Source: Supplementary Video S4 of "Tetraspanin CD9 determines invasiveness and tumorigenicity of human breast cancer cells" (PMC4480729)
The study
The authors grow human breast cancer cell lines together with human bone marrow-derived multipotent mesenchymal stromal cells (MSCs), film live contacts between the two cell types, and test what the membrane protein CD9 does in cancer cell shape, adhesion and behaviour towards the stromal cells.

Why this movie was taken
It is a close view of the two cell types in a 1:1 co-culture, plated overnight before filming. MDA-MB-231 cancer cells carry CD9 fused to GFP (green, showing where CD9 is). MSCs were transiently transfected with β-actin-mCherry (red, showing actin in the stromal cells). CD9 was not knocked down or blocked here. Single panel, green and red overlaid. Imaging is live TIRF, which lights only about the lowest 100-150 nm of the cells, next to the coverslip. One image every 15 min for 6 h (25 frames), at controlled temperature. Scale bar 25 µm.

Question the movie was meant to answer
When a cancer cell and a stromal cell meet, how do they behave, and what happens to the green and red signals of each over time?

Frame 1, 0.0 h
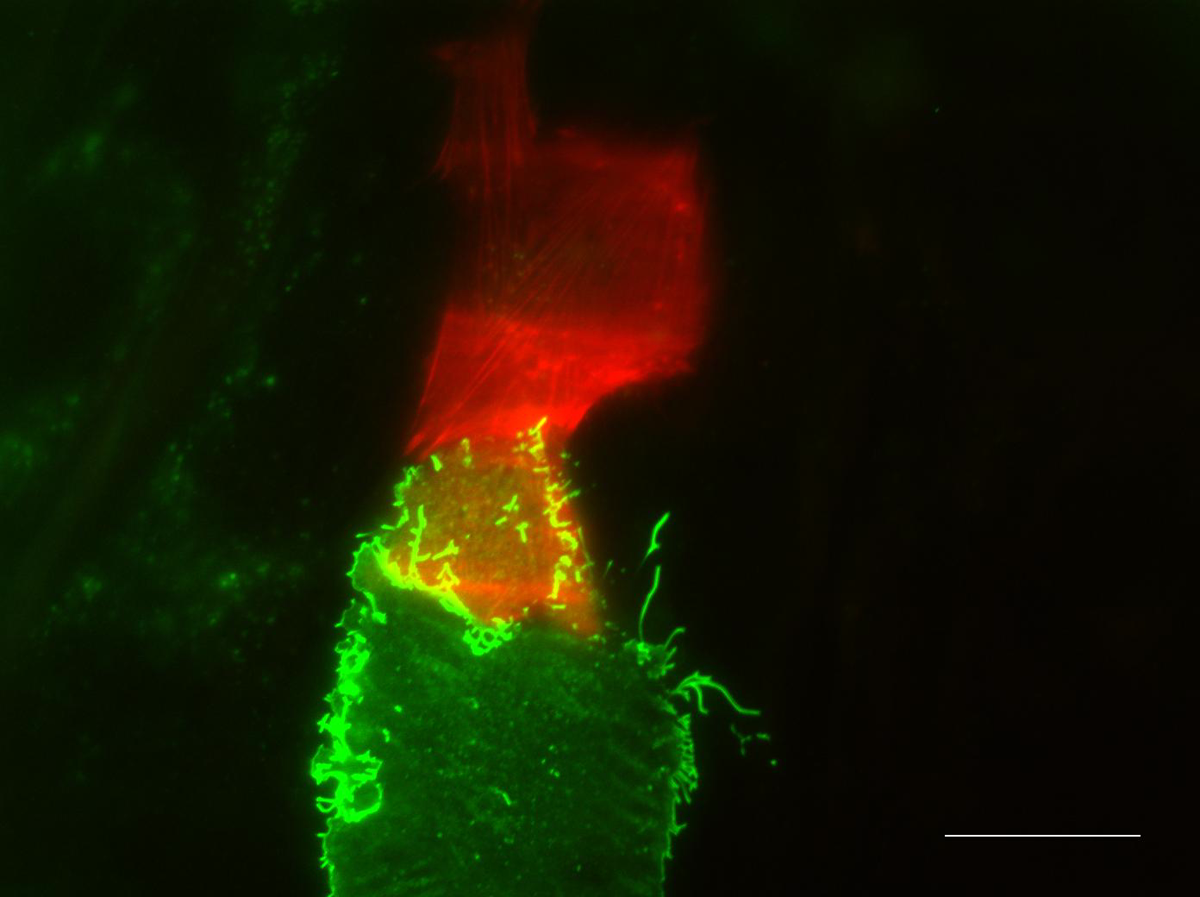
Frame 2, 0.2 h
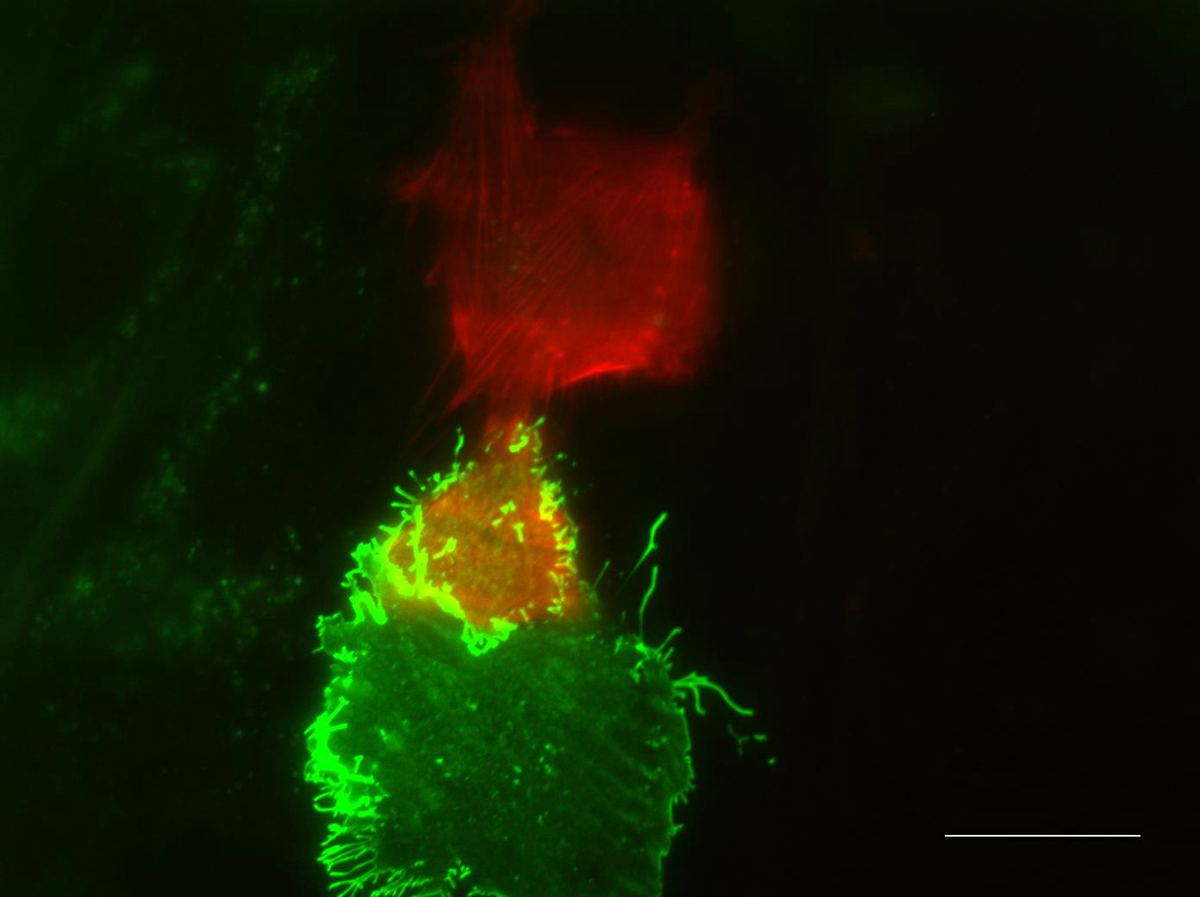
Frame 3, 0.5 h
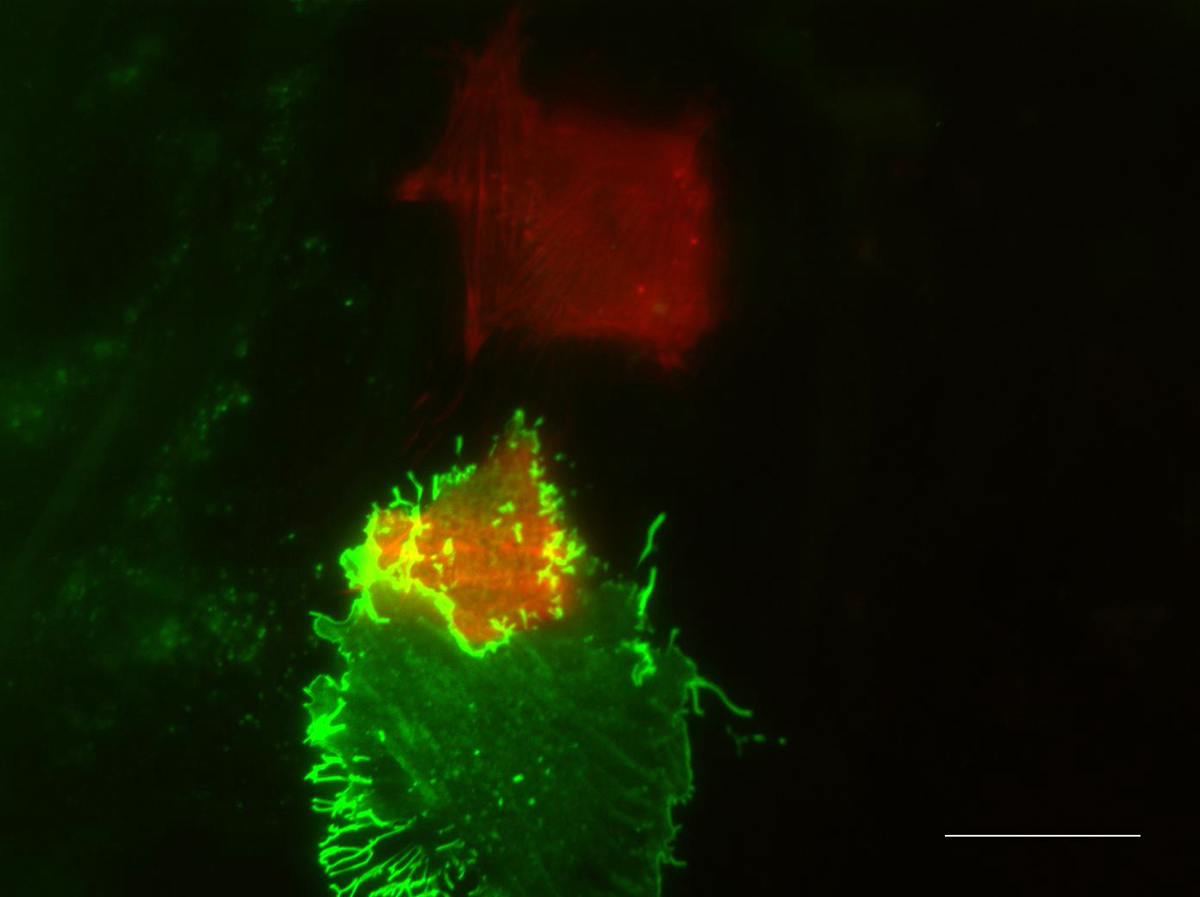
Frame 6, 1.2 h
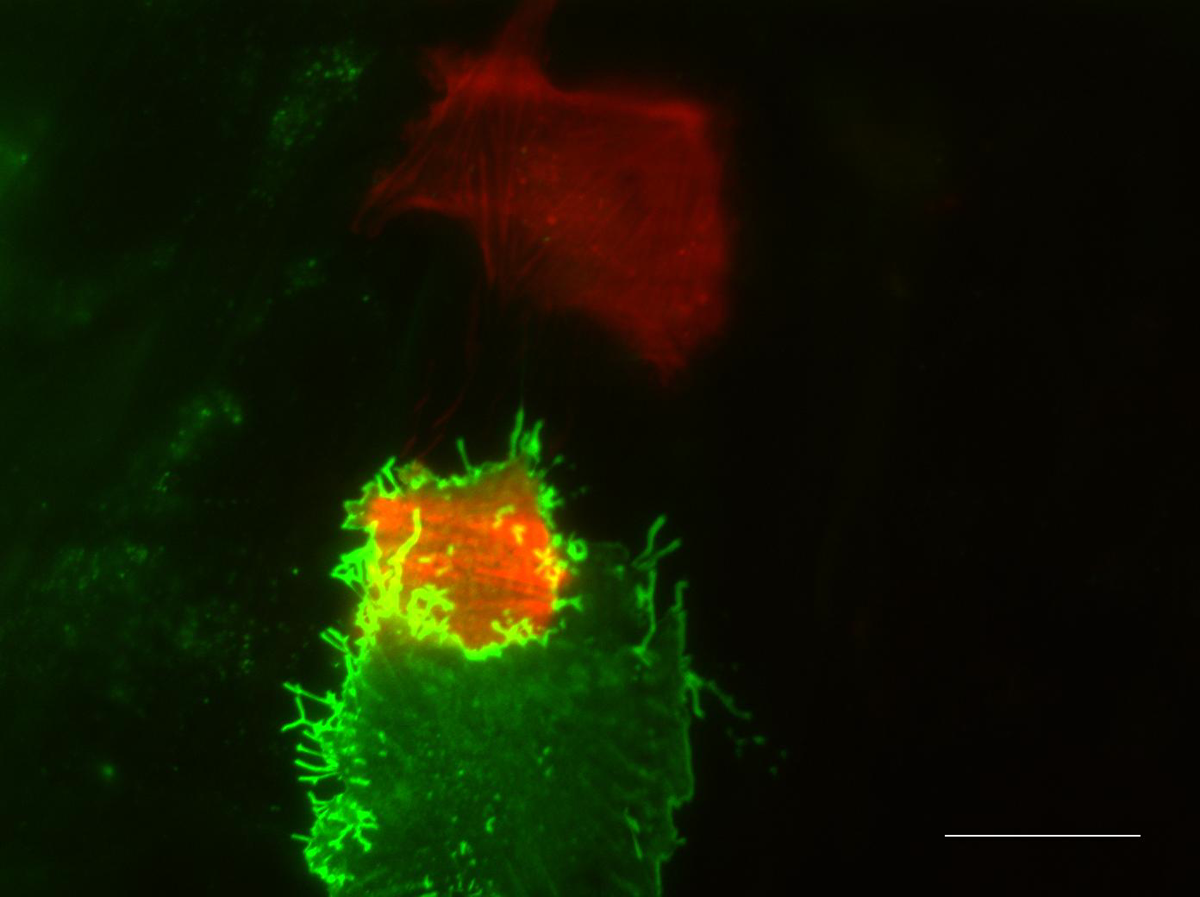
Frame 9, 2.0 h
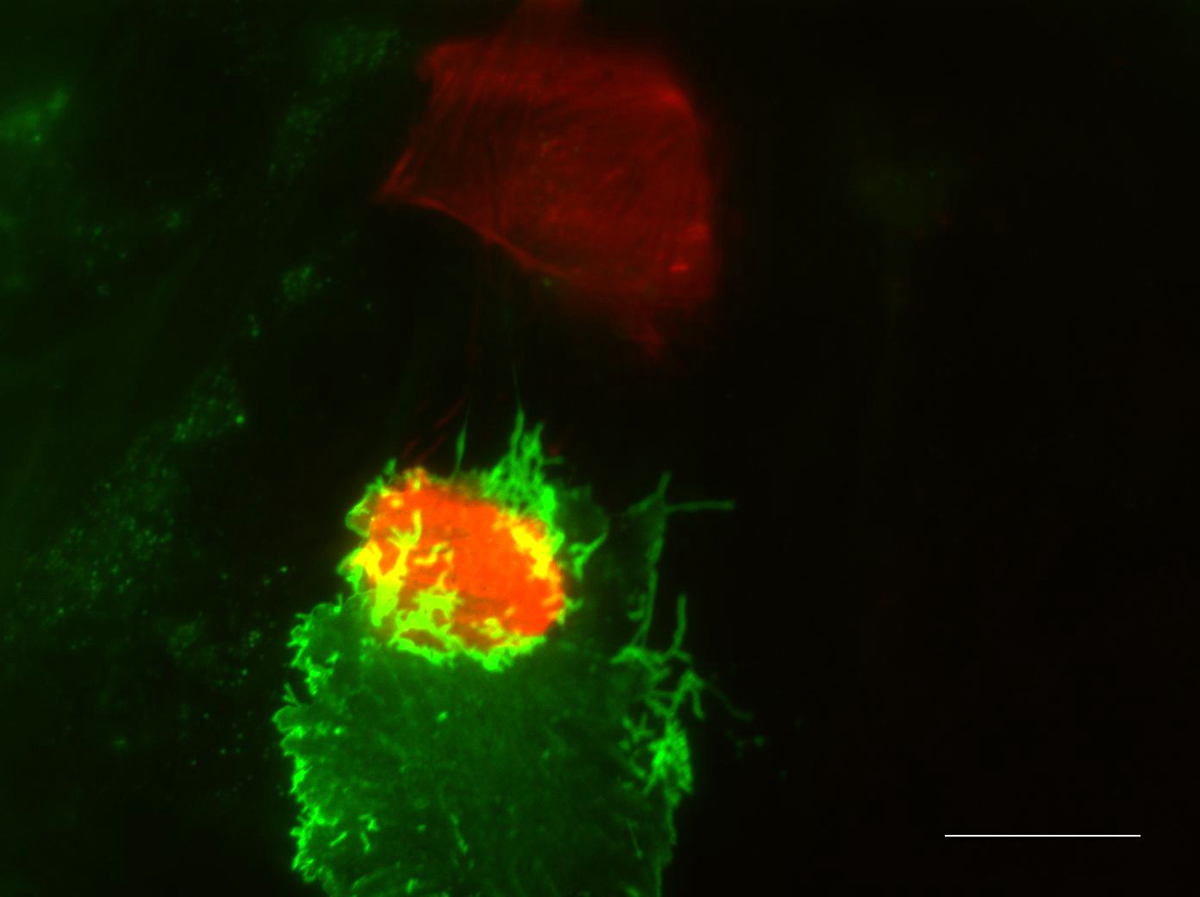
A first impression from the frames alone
The patch has its own cross-running actin bands before the MSC separates. Frames: at 0.0 h brighter actin bands run across the lower part of the zone, while strands in the adjoining MSC sheet run toward the zone, at a steep angle to them. The actin level also steps down sharply where the CD9 zone begins. The notes date the transverse bands to after the break. Inference: the patch was already a separate mechanical unit at frame 1, so the neck loss may be two bodies disengaging rather than one MSC being torn. This favours a pre-existing cell or earlier fragment.

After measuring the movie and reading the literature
Cross-running actin precedes the break, cause open
In the one filmed event, the part of the stromal cell overlapping the cancer cell already has actin running across it before the link is lost, but neither this nor any measurement here can tell whether that part was already a separate body.

The tests that would decide this cannot be run: no stromal membrane label, no depth, no frames before 0.0 h, no ablation. Two tests I added came out against my first reading. This is one event in the one movie with an actin marker.

The question is whether the red patch at the cancer cell was already a separate body when filming began, or the end of one stromal cell that was then lost.

What is seen: cross-running actin is present before the link is lost. At frame 1 one strong band crosses the lower zone (contrast 0.20), with weak ones above. With CD9-bright pixels masked, zone actin lies near horizontal (-0.9 deg, bootstrap -15 to 9) and the sheet near -50 deg. The band leaves the green seam and barely correlates with green. Dating the bands only to after the break is therefore wrong, though alignment rises from 57% of tiles to 81-83% at frame 3.

The step is weaker than described. Red falls within about 2-3 um of the CD9 front, but much of that is the end of a bright belt. Without it, sheet and zone are equal on the left and differ by about 15-22% elsewhere. A thin cancer-cell layer beneath could also dim red in TIRF, which is untested.

For one cell: red spans the border 160 px wide at frame 1, narrows to 51 px, and is gone at frame 3 (levels 200, 105, 19). Overlapping bodies could look alike, so this is support, not proof.

Against one cell: with CD9-bright pixels removed, no bundle stands out from the interior at the border. The frame 1 bands match frame 2 better (0.63, null 0.24) than any later pair, after a shift that reaches the search limit, so they may persist through necking. I withdraw my claims of a continuous margin and of turnover at the break. The neck is narrowest near the CD9 tip, and CD9 outlines most of the zone.

Differently directed bundles within one cell are ordinary (PMC4714978), so the bands alone do not imply a membrane between them.

The source prints these frames as Fig. 8D and reads them as uptake of a large piece of a stromal cell. I found no actin-direction analysis or continuity test in the passages read. Figs 2, 10 and S2 do not show this experiment. No other movie carries an actin label.

Verdict: bands real and earlier than the break; step partly as claimed; cause open. One stromal cell necked and lost is about 60% likely, a separate body about 30%. What is left as new is only the timing of the bands in this one event.

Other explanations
1. Patch already a separate red+ body (earlier MSC fragment, second MSC, or double-positive cancer cell): about 30%, raised from 22%. For: own bands before the break, possible band persistence, CD9 outline, parting at the CD9 tip, no bundle shown across the border. Patch red also rises afterwards (5.1 to 8.9 million summed grey levels by frame 13), though over half of pixels are saturated. Methods say both MDA-CD9-GFP cells and MSCs were transfected with mCherry-actin in the study, so a double-positive cell is conceivable. Against: broad bright link at frame 1, an unlikely look for mere contact but not excluded in overlay.

2. Bands are lit ridges or folds of an overlapping layer: about 10%. TIRF attenuation by a cancer sheet under the MSC may well contribute to the step, since red falls within about 2-3 um of the green onset. Untested without depth.

3. Display, codec or drift: excluded for the main band. Dark background 6-8 and upper-sheet red 82-101 over frames 1-5; shifts in frames 1-4 at most 2.4 px; CD9 rods moved 5-6 px or less. Red noise follows bright green structures, so these were masked.

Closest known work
Nearest: PMC4480729 (source; passages and Fig. 8 opened): same event, read as uptake of a piece of one MSC. Left as new: only that cross-running actin precedes the loss of the link in this one event.

PMC4714978 (opened, passages): transverse arcs, dorsal and ventral stress fibres at different angles connect and fuse within one U2OS cell. Same: differently directed bundles in one cell. Differs: no partner cell, no break.

PMC10561721 (opened, passages): breast cancer cells engulf MSCs by a phagocytosis-like mechanism. Differs: no actin bands or neck in passages read.

PMC6412741 (opened, passages): actin dependence of MDA-MB-231/MSC fusion. Differs: hybrid counts, no live break.

PMC7842913 (abstract only): cell fragmentation from failed rear retraction with strong stress fibres. Differs: bacterial effector.

PMC6837525 (abstract only): fibroblast contents passing to cancer cells by projection pumping. Differs: organelle dye, no torn patch.

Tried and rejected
My own band-turnover argument: withdrawn. Low-zone coherence falls and recovers (0.54, 0.16, 0.40, 0.56 in fixed boxes), but the pattern match at 1-to-2 is the best of all intervals once shift is allowed; later intervals include several no better than the null (5-to-6 0.40 vs 0.40; 6-to-7 0.44 vs 0.51), so the test cannot date turnover. My continuous right-margin bundle: withdrawn, as the earlier trace included CD9-bright pixels. Green bleed-through and drift as the source of the bands. Edge blur as a height test: uninformative. Whole step as a sheet-to-patch difference: belt explains much. Summed red over time: saturated. S1-S3 for repetition: wrong markers. First script failed on a missing module.

